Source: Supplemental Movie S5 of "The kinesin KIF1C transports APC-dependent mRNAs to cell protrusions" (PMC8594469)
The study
The authors ask how a group of mRNAs is distributed inside cultured cells and whether particular kinesin motors are involved, using siRNA depletion and live imaging of single mRNA molecules.

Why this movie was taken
It is the control siRNA cell of a set in which other cells received siRNAs against KIF1C, KIF5B or KIF3A. A live NIH/3T3 mouse fibroblast, filmed about 30 min after plating on fibronectin, while spreading, stably expresses a reporter mRNA (β-globin coding sequence, 24 MS2 binding sites, mouse Net1 3′UTR) and MCP-GFP (green), which binds those sites; green spots are single reporter mRNAs. Left panel: raw signal. Right panel: the same signal with accumulated tracks of individual spots overlaid; only tracks longer than 2.5 s are shown, and warmer colours mean straighter (more linear) tracks. Spinning disk confocal, about 6.67 frames per second for 1 min; clock in seconds. Scale bar 5 µm.

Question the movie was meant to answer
Where are the reporter mRNA spots in a control cell, and what kinds of movement do they make over one minute?

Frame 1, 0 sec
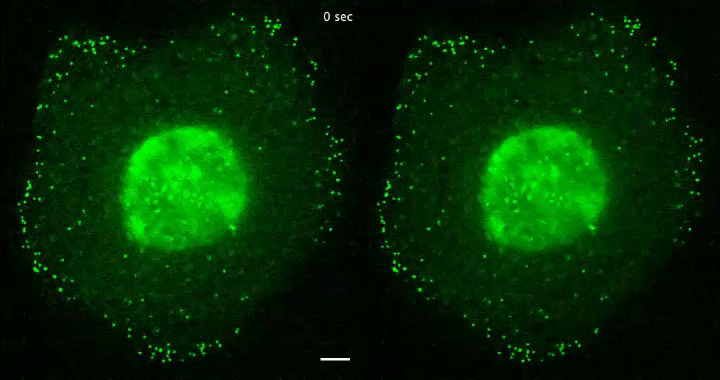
This spreading fibroblast already holds most of its cytoplasmic reporter mRNA at its outer margin, as if delivery from the nucleus and retention at the edge had been running before filming began. Each spot is one reporter transcript carrying many MCP-GFP molecules on its MS2 sites. The Net1 3′UTR supplies the address: in other work, this sequence directs RNAs to protrusions along microtubules, with the APC protein involved. Kinesins walking toward microtubule plus ends, which mostly point outward in fibroblasts, are the natural candidates for carrying it, so this control cell sets the baseline for the motor depletions.

The mRNAs line much of the periphery, but unevenly, crowding at several bulging stretches of the edge and thinning out between them, while only scattered single spots lie in the wide cytoplasm around the nucleus. Those few could be in transit, diffusing or paused; one frame cannot say. The nucleus glows because unbound MCP-GFP collects there, probably through a nuclear localization signal, which also keeps cytoplasmic background low. Spots over it may be transcripts not yet exported, or cytoplasmic ones above or below it. No tracks have accumulated yet, so whether the edge mRNAs are anchored or still moving remains open.

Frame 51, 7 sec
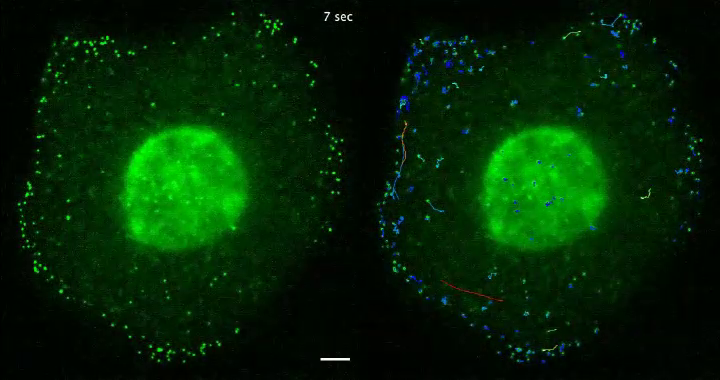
Most reporter mRNAs at the margin are now seen to stay put. Over a couple of seconds they typically shift only about 0.3 µm, less than half as far as mRNAs in the interior, and the clusters keep their positions, as expected if transcripts are retained. In other work, APC-containing RNA complexes are anchored at the plus ends of detyrosinated microtubules in protrusion tips (PMC5638855), one candidate tether; dense cortical cytoplasm is another.

Against this background, directed transport is rare but striking. One mRNA starts about midway between nucleus and margin and runs obliquely outward for about 11 µm in 6 s, then disappears some 5 µm short of the edge. It moves at nearly 3 µm/s at first, creeps for about a second, then resumes along the same line at about 2 µm/s. A kinesin that stalls and restarts on one microtubule fits this better than diffusion, though neither is labelled. Another mRNA travels about 6.5 µm along the left margin, where a neighbour's path joins its route, so not all movement there is radial delivery. Short, bent tracks in the interior suggest diffusion or brief motor attachments. Tracks under 2.5 s are not drawn, so transport may be undercounted.

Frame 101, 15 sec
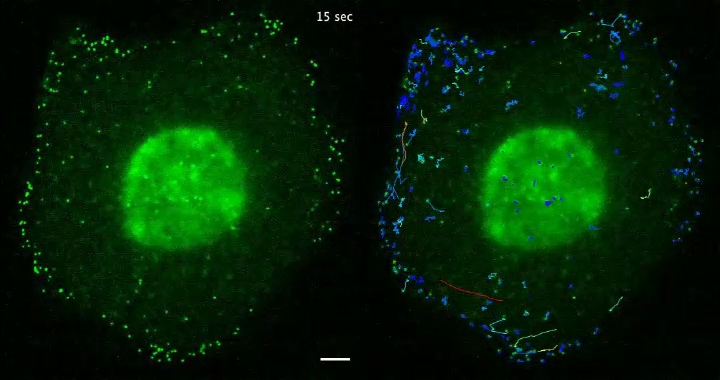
Retention still dominates at the margin, while a few mRNAs arrive or shift by directed runs. The clearest is in the bulge below the nucleus: a transcript that had only a short track at 7 sec travels obliquely toward the edge, covering about 7 µm by 10 sec at roughly 2.5 µm/s. It stops at the inner border of the mRNAs gathered there, and a spot stays at that place, jittering, for most of the next four seconds. As far as crowding allows, this looks like microtubule-motor delivery followed by retention.

Near the sparsely populated lower-right margin, an mRNA moves about 3 µm in just over a second, then stops and holds its position. It runs along the edge toward the lower bulge rather than outward, so a motor-like move can also shift a transcript sideways before it is held. The earlier long runner gains no more path, so it probably left focus. Bent paths in the interior suggest interrupted transport or diffusion.

Elsewhere, edge mRNAs mostly add compact, low-linearity tracks without dispersing. Spots over the nucleus remain confined too, with no export visible. The denser overlay reflects accumulated tracks, not more mRNA at the edge.

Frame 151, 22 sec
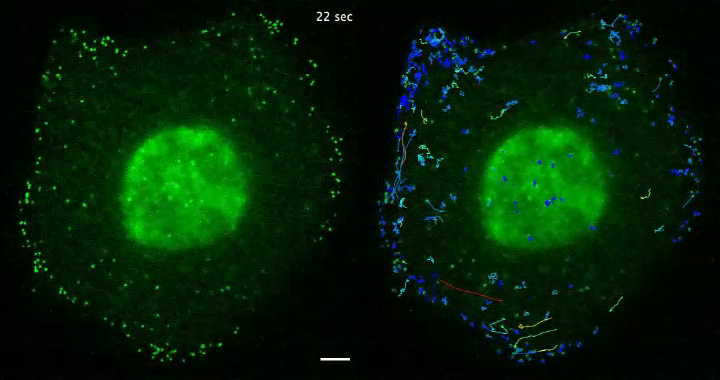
Two modes of movement continue: mRNAs held at the edge, plus a few fast runs that end in a stop, so the cell is adding little to an already polarised distribution. In the bulge below the nucleus, a transcript runs about 6 µm obliquely toward the margin between about 17.5 and 20 sec, at roughly 2.5 µm/s, then stalls a few micrometres short of the edge mRNAs. Its path is nearly parallel to the earlier run there and goes the same way, as motors on similarly aligned microtubules would produce.

Beside the earlier path on the left margin, an mRNA runs about 6.5 µm along the edge in 3 s, slipping past stationary neighbours into the lower cluster, where it stays. Its track scores low in linearity because long jittering follows the run, not because the run was crooked. Motor-like movement therefore also redistributes mRNA along the edge, and in the opposite sense to the first margin runner.

Above the nucleus, an mRNA that had been jittering drifts about 3 µm over some 6 s, passing alongside the nucleus rather than toward the nearest edge. This slow, crooked movement fits diffusion or brief motor attachments better than sustained kinesin transport.

Elsewhere, the margin clusters persist, and spots over the nucleus stay confined.

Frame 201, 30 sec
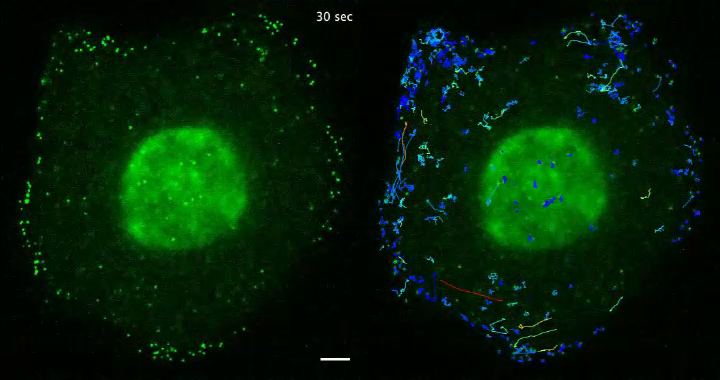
The margin pool stays held while new movement shifts to the upper part of the cell. From about 27 sec a transcript beside the upper-right cluster breaks from tracks that had been compact and lays down a gently curved path of about 5 µm toward the nearby edge, at around 2 µm/s. A brief motor attachment would explain this switch, although a tracking link between neighbouring mRNAs could mimic it. Along the upper margin, an mRNA travels about 4 µm toward the upper-right cluster in under 3 s, and within a second one travels part of the way back on a separate arc. If it is the same molecule, it reversed, as cargo shared by opposing motors or carried on oppositely oriented microtubules might.

The mRNA drifting past the nucleus stops adding path at about 22 sec. Two other transcripts then add short, hooked paths beside its end, wandering without progress toward the edge, which supports diffusion or short-lived attachment.

Confinement over the nucleus is no longer complete: an mRNA that had been jittering at the left rim runs 3–4 µm inward across the nucleus in about 1.5 s. Smooth movement at over 2 µm/s marks it as a cytoplasmic transcript above or below the nucleus, probably on a motor; it does not demonstrate export.

No run matches the first 11 µm one.

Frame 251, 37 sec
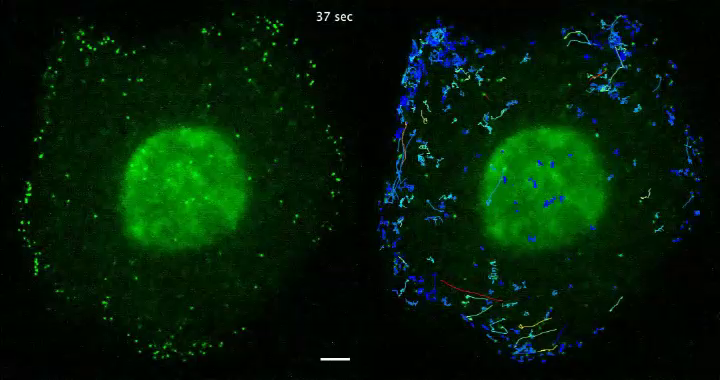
Outward transport comes in a small burst while the margin pool stays held, so delivery in this control cell looks intermittent rather than like a steady stream. Three separate mRNAs run outward between about 33 and 37 sec. Below the nucleus, one crosses about 5 µm in 1.5 s, starting near the first long route and stopping beside edge mRNAs at the lower-left margin. In the lower bulge another covers almost 5 µm in under 2 s, reaches the edge pool and stays there as a jittering spot. Beside the inner side of the upper-right cluster, a third moves more slowly, about 4 µm at just over 1 µm/s, heading from the interior toward the cluster. Fast, straight approaches that end in confinement are what motor delivery followed by capture would look like, although neither motor nor tether is labelled.

The route begun beside the upper-right cluster by 30 sec also continues outward into it, but its low linearity leaves pausing or linking of neighbouring mRNAs possible.

A short straight path above and left of the nucleus is too brief to interpret.

The mRNA over the left nuclear rim moves about 2 µm further, past a stationary neighbour, and then settles over the nucleus. Other spots there stay confined, giving no support for export.

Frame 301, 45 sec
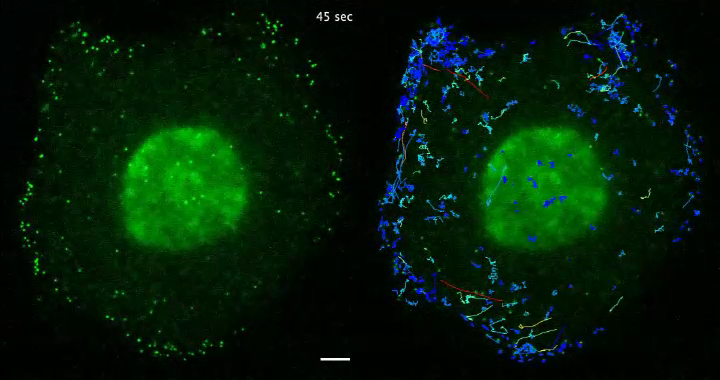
The cell makes its second run of about 10 µm, so sustained outward transport is infrequent but not a one-off. From the cytoplasm above and left of the nucleus, where its path had just begun, an mRNA travels outward in a nearly straight line for about 9.5 µm between 37 and 40 sec, slowing only briefly. It drops out of view for about half a second, and a collinear stretch then leads into the dense upper-left margin pool by about 42 sec. The gap between the stretches is what the same molecule would cover at its earlier speed, so the whole run is probably one journey of some 13 µm. At roughly 3 µm/s with a nearly constant heading, this is probably a kinesin carrying its transcript along one microtubule, although speed alone cannot identify the motor. Whether the mRNA is then retained is lost in the crowd.

Elsewhere, edge mRNAs stay held and the earlier long routes barely lengthen. The mRNA that had moved in from the left nuclear rim now only jitters beside its neighbour, so that movement has ended without any sign of export.

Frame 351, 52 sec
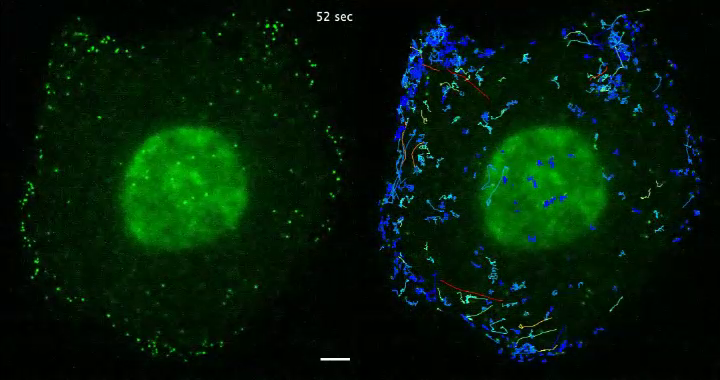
No third run of about 10 µm appears. The control cell instead makes shorter directed moves around a margin pool that stays mostly held. In the upper-left interior, an mRNA moves nearly 4 µm outward in about 2 s. Just inside the left margin, another follows a smooth arc with about 4.5 µm of net travel in 3 s, ending roughly parallel to the edge instead of reaching it. A continuous curve at steady speed suggests a motor ride along a bent microtubule.

Retention can also be broken: an mRNA that had sat at the tip of the upper-right cluster leaves it at about 50 sec, runs some 4–5 µm along the extreme edge at about 3 µm/s, and settles at a new spot beyond the cluster. Held transcripts are therefore not all permanently fixed, and some can be remobilised, probably by a motor.

At the left nuclear rim, a transcript slides about 3 µm along the rim, pauses for over a second, then turns back over the nucleus. A pause followed by a change of direction fits a cytoplasmic mRNA switching tracks or motors above or below the nucleus; it does not show export. Other spots over the nucleus stay confined, and the right-hand cytoplasm adds only short, crooked tracks.

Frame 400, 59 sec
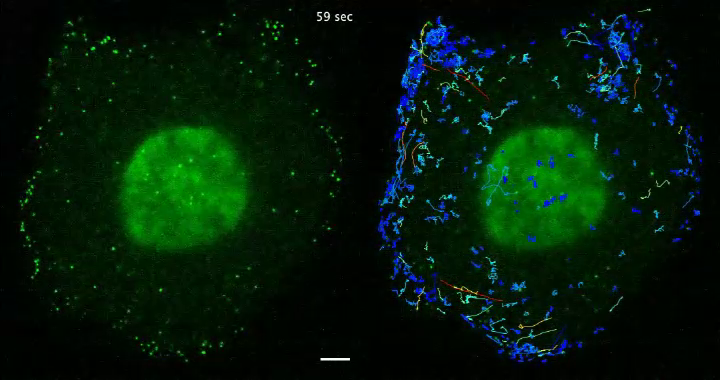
The control cell ends the minute as it began, with its reporter mRNA held at the margin and only a minority of transcripts making directed moves. Below the nucleus, an mRNA moves about 3.5 µm outward almost on top of the first long run, in the same direction but with a wobble and a stop. Reuse of this route some 55 s later suggests a lasting microtubule or bundle, though none is labelled.

At the lower-left margin, another transcript advances over 4 µm to the very edge in about 3 s, pausing once on the way, and then holds there, a further arrival followed by retention. On the inner side of the upper-right margin, one moves 3–4 µm in 1.5 s toward the upper lobe, then pauses. A path of about 6 µm skirts the outer side of the upper-left pool toward the cell's corner, also with a pause; crowding leaves mislinking possible. These stop-and-go moves probably reflect brief motor rides.

The branching path over the left nuclear rim is mainly one mRNA that crosses inward, rests for several seconds and shifts again, so it is a cytoplasmic transcript in intermittent motion rather than one being exported. Retention and intermittent transport thus form the baseline, but only the depleted cells can test which kinesin matters.

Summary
The Net1 3′UTR reporter transcripts in this spreading fibroblast behave as a retained margin pool with intermittent directed traffic. At 0 sec most cytoplasmic mRNAs already line the edge, crowded at its bulges: roughly 60–70% of detected spots lie within 3 µm of the margin, a strip holding about a quarter of the cytoplasmic area. This proportion hardly changes by 59 sec, so the filmed minute shows maintenance of a polarised pattern rather than its creation. Most edge mRNAs jitter, shifting about 0.3 µm in 2–3 s against about 0.7 µm in the interior.

Two long, nearly straight outward runs stand out. One, below the nucleus, covers about 11 µm by 6 sec with a slow stretch; the other, toward the upper-left pool, covers 9.5 µm from 37 to 40 sec, probably 13 µm in all. Runs of 4–7 µm recur between them, many at 2–3 µm/s, including in the lower bulge (7–10, 17–20 and 34–36 sec) and toward the lower-left margin (33–35 and 54–57 sec). Several end in a jittering stop at or near the edge. Others run along the margin, or across the nucleus above or below it. Most spots over the nucleus stay confined, and no export is demonstrated.

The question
The reporter mRNAs are mainly at the cell margin, in uneven clusters, with scattered spots in the interior and over the nucleus; the raw panel shows this clearly from 0 to 59 sec. Most tracked mRNAs move locally. About 3% of tracks contain a straight move of 3 µm or more within 3 s, and among straight moves of at least 2.5 µm outward ones outnumber inward ones about three to one, many others being oblique or along the edge. The movie answers the question clearly for location and kinds of movement, and only partly for mechanism and frequency, because short tracks are omitted and crowding permits mislinking. Microtubules and motors are not labelled here. In the companion cell filmed before and after nocodazole, moves of 3 µm or more fell from 40 to 1 and the edge crowding was largely lost, which supports microtubule-based transport and a microtubule-dependent margin pool. Other work names KIF1C as the main motor of this pathway (PMC12002053); one control cell cannot show which kinesin acts.

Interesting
1. mRNAs arrive by fast runs and then jitter in place (10, 36 and 57 sec), whereas one held mRNA leaves the upper-right cluster and resettles beyond it (50 sec). Capture and release may be balanced at the edge. Confidence is moderate for arrivals and release, low for balance. Test: photoactivate edge mRNAs and measure residence time, with and without APC.

2. Several straight paths below the nucleus are close together, nearly parallel and all run outward, and one near 57–59 sec overlies the first long run, suggesting reuse of a microtubule bundle. Confidence is moderate for aligned routes and low for shared tracks. Test: two-colour imaging with labelled microtubules, marking detyrosinated ones.

3. mRNAs run along the left margin in both directions (0–6 and 17–20 sec) and out and back along the upper margin (23–27 sec), so transcripts are redistributed along the edge. Confidence is fairly high for the left-margin runs, which can be followed as single spots, and low for the motors involved. Test: sparse photoconvertible labelling with fast imaging after blocking dynein or individual kinesins.

